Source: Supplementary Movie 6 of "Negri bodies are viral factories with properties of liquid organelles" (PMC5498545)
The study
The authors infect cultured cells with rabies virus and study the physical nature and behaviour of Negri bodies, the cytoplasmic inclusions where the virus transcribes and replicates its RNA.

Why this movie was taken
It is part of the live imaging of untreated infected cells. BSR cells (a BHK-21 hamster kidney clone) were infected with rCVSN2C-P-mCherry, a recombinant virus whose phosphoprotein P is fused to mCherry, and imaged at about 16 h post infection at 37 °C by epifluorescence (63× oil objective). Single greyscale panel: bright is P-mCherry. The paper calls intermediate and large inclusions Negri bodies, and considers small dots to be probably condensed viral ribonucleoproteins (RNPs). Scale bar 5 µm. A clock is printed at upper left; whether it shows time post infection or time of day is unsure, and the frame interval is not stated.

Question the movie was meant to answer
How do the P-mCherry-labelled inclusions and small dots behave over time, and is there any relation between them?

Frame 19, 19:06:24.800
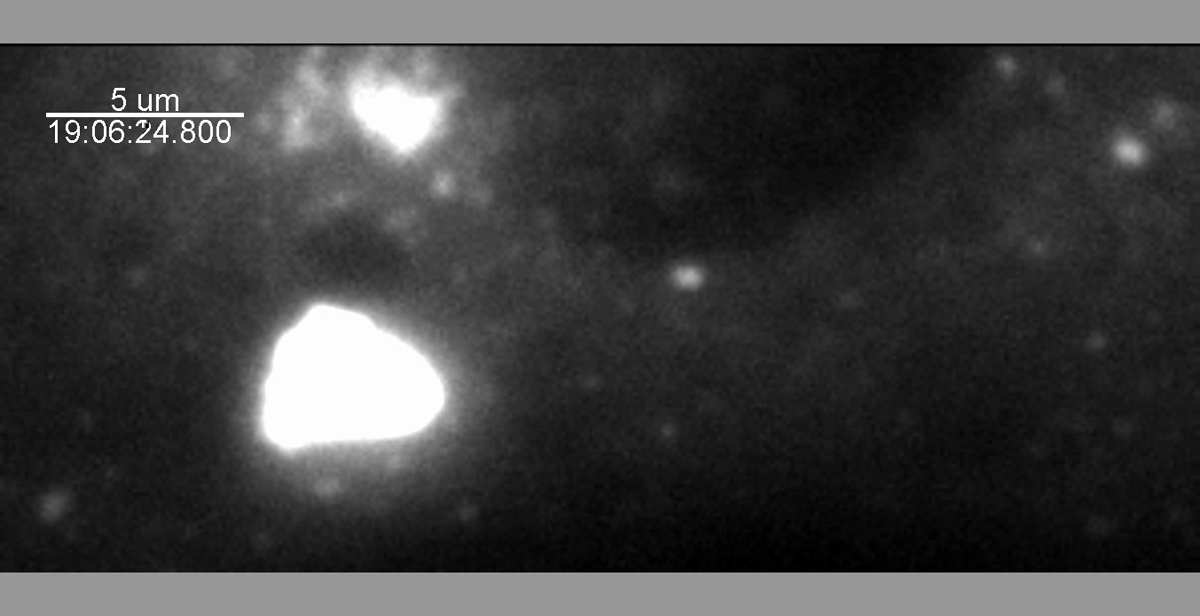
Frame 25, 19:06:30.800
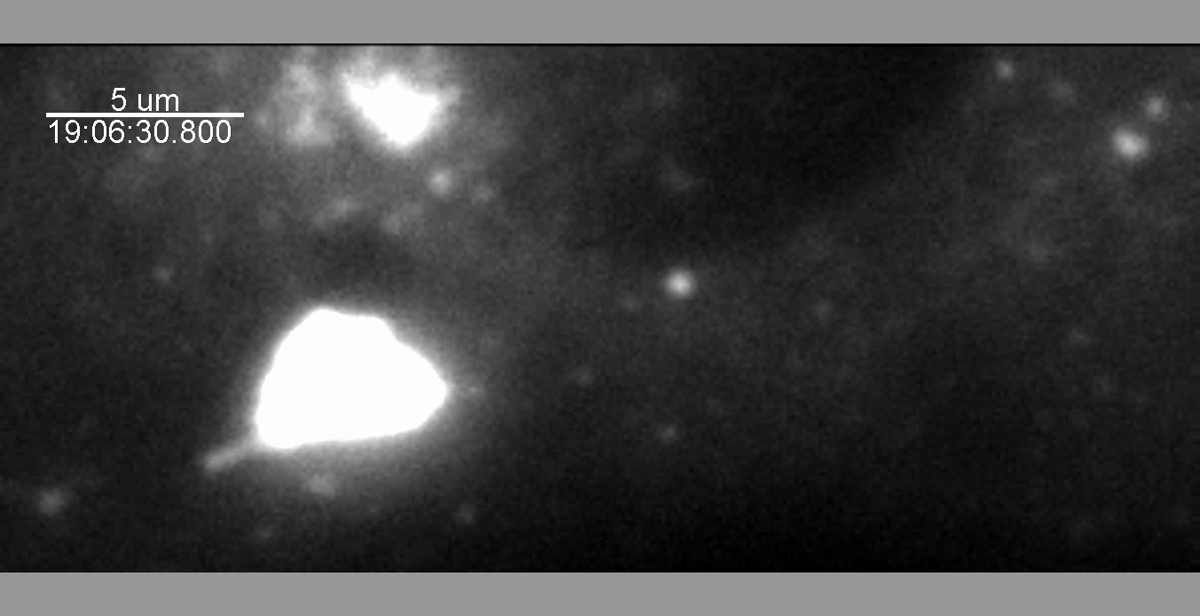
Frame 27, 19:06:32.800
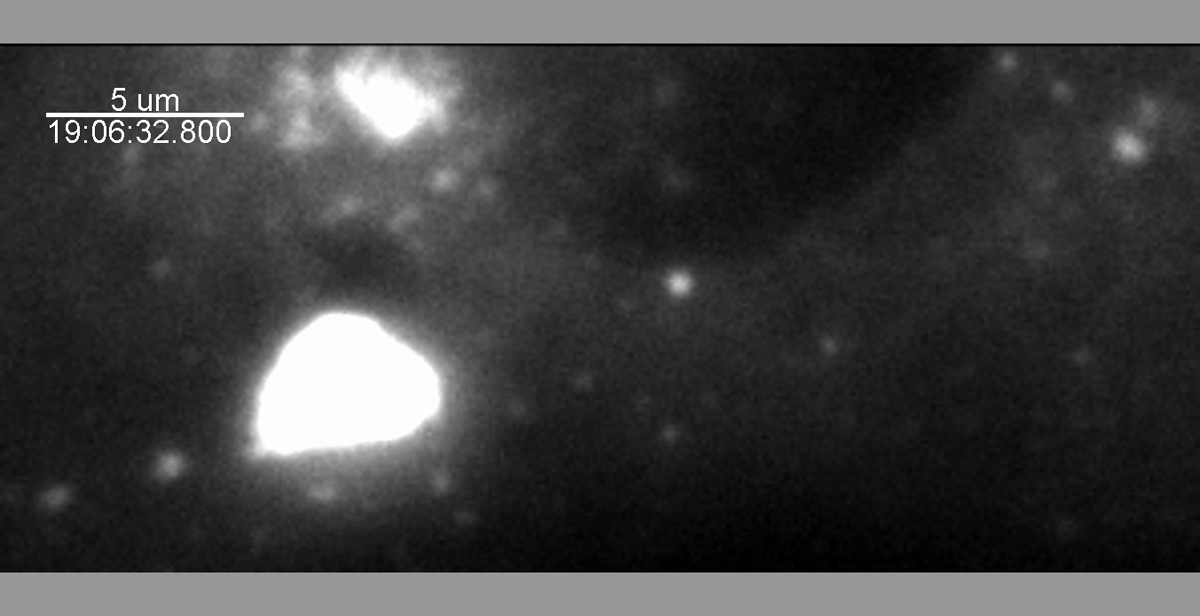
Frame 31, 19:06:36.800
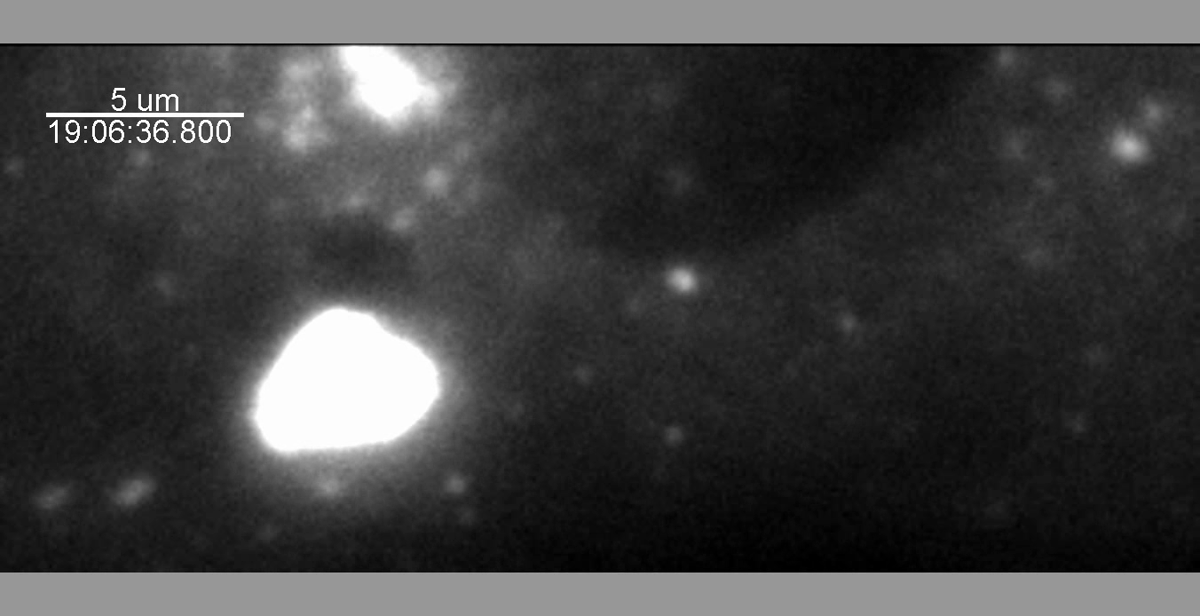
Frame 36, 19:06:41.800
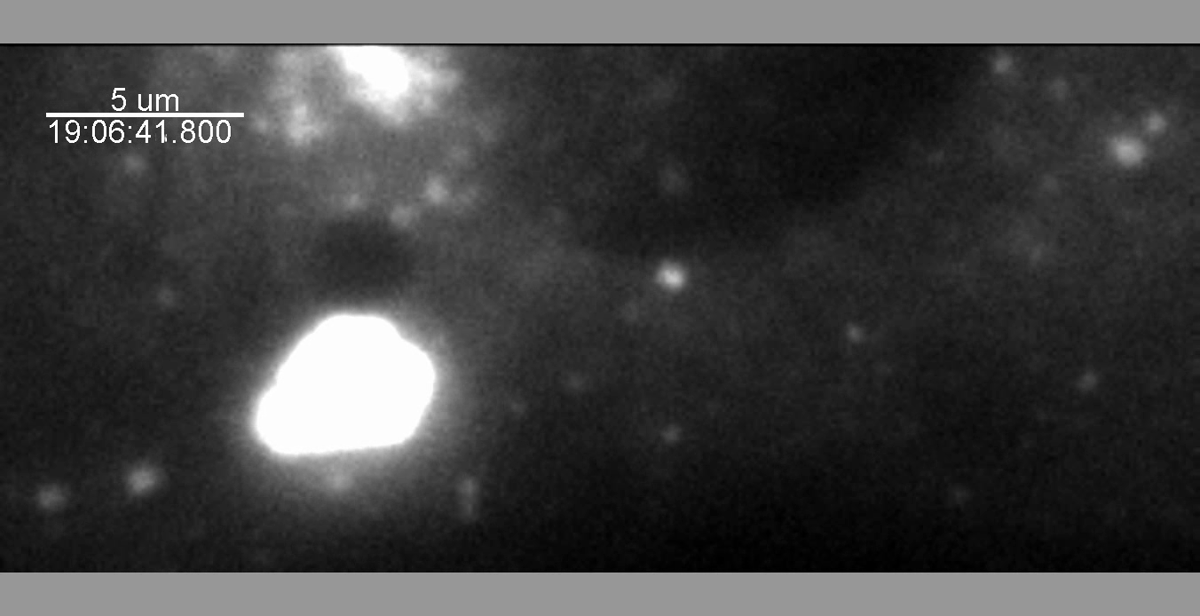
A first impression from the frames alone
A strand is drawn from the Negri body and replaced within one second by a detached P-rich dot, while the stub is reabsorbed. Seen: the corner is blunt in frame 24. A straight strand of about 1.4 µm, brighter at its tip, is attached in frame 25. In frame 26 a compact dot lies beyond a clear gap, and the stub is gone by frame 28. Afterwards there are two dots beyond this corner where there had been one. Inference: a local outward pull stretches a soft condensate, which pinches off a piece, probably condensed RNPs. This is the clearest relation between large inclusions and small dots in the movie, and it suggests that export can be a mechanical event lasting about a second. A fast dot blurred during exposure remains the main alternative.

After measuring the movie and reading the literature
Rabies inclusion ejects a dot through a strand
A rabies virus inclusion briefly puts out a thin bright strand and one second later a separate bright dot lies just beyond it; this very event is already printed in the source paper as ejection of viral ribonucleoprotein, although the figure labels frames that are 1 second apart as 5 seconds apart.

The observation is real, for one event in one cell. In frame 24 the lower-left corner of the large Negri body is blunt; in frame 25 a straight strand about 0.5 µm wide and just over 1 µm long is attached there; in frame 26 a compact dot lies beyond a gap, with a short spike on the body, gone by frame 28. Halo-corrected signal beyond the corner jumps from 2.3k to 63.6k in one frame. There is no splice, focus change or large drift. One dot lay beyond this corner before; two remain to frame 50. The strand's tip is hardly brighter than the rest.

What the explanation needs but the movie cannot give comes first: no label shows that the dot is an RNP, nothing measures a pull, and one exposure per second cannot separate a liquid neck from a blurred dot. My flux test does not decide either: the strand carries more signal than the dot (63.6k against 51k), but about 48k once the inner 0.3 µm is left out. Saturation hides any loss of mass from the body.

That P-rich material left this inclusion is still the best reading, about 85%. No comparably bright isolated dot vanishes beforehand, and a smaller release follows on the right. Attached strands occur in 2 of 2 other infected-cell movies opened and in 0 of 1 N-P control. Only Movie 9, under nocodazole, shows a piece travelling on from the strand; in Movie 7 no released dot was traced. The nocodazole strand, one cell, speaks against a need for intact microtubules. The paper suggests RNP compaction and loss of solubility; the first reader's pull remains inference. The released dot is slow, 0.04-0.62 µm/s, not the paper's roughly 1.4 µm/s.

The finding is not new. Fig. 5a prints this event: its panels match frames 24-29, with arrowheads on strand and right spike and arrows on the released dots. The supplement title is 'RNPs are ejected from NBs', reviewers raised pinching, and a later review calls the mechanism unknown.

Two small residues remain. The figure says 5-s intervals while the movie clock gives 1 s. And the same corner extended three times, with a lasting dot after one; this may be failed release, but faint spots in frames 14-15 leave a dim release possible, and it is a single corner. Faster, shorter exposures would separate neck from blur.

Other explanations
(1) A dot leaving the body fast and blurred within one exposure, no liquid neck: about 35%. For: strand is straight, nearly even, about dot-wide; exposure unknown. Against: a spike stays on the body in frames 26-27; the dot slows to 0.3-0.4 µm/s at once; a comparable strand in Movie 9 lasts several frames. The flux test does not decide: the whole strip is 63.6k against 51k for the dot, but without its inner 0.3 µm, which may be body edge, about 48k remains (from the profile), slightly below the dot. It would still be ejection. (2) A pre-existing dot passing or bouncing off the corner, or emerging from above or below the body: about 12%. For: one focal plane, and the bright body hides dots over or under it. Against: no matching lost dot in the searched field (the body and the bright upper clusters were excluded from that search); protrusions of the body itself beforehand. (3) Membrane tubule or vesicle carrying P-rich material: about 2%, no membrane label. (4) Artefact (drift, splice, focus): about 1%.

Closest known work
PMC5498545 (source, opened) is the nearest: same event, same frames, same reading as ejection; it proposes a solubility-driven cause and prints 5-s labels. Left as new: strand dimensions, the 1-s timing, and two extensions that retract, all from one cell. PMC7835873 (review, passages opened): repeats the RABV ejections and says the mechanism remains unknown. PMC9262236 (RSV RNPs, microtubules and Rab11; abstract opening only): RNP transport, no release strand mentioned there. PMC10088059 (ER contacts and fusion or fission of membraneless organelles; abstract opening only): another way a condensate may divide.

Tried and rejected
Protrusion detectors in Movies 7 and 11 missed the strand visible in Movie 7 or failed on background; replaced by a connected-extension score. First strand profile used wrong coordinates. Body area as a measure of lost mass: hidden by saturation and drift. Strand-versus-dot flux as a test of neck against blur: depends on where the body edge is set, so undecided. Lengths printed for Movie 9 in a check are void (scale bar misread). Movies 1-5, 8, 10 and 12 were not opened; Movie 12 is a second control the authors describe as without ejection.

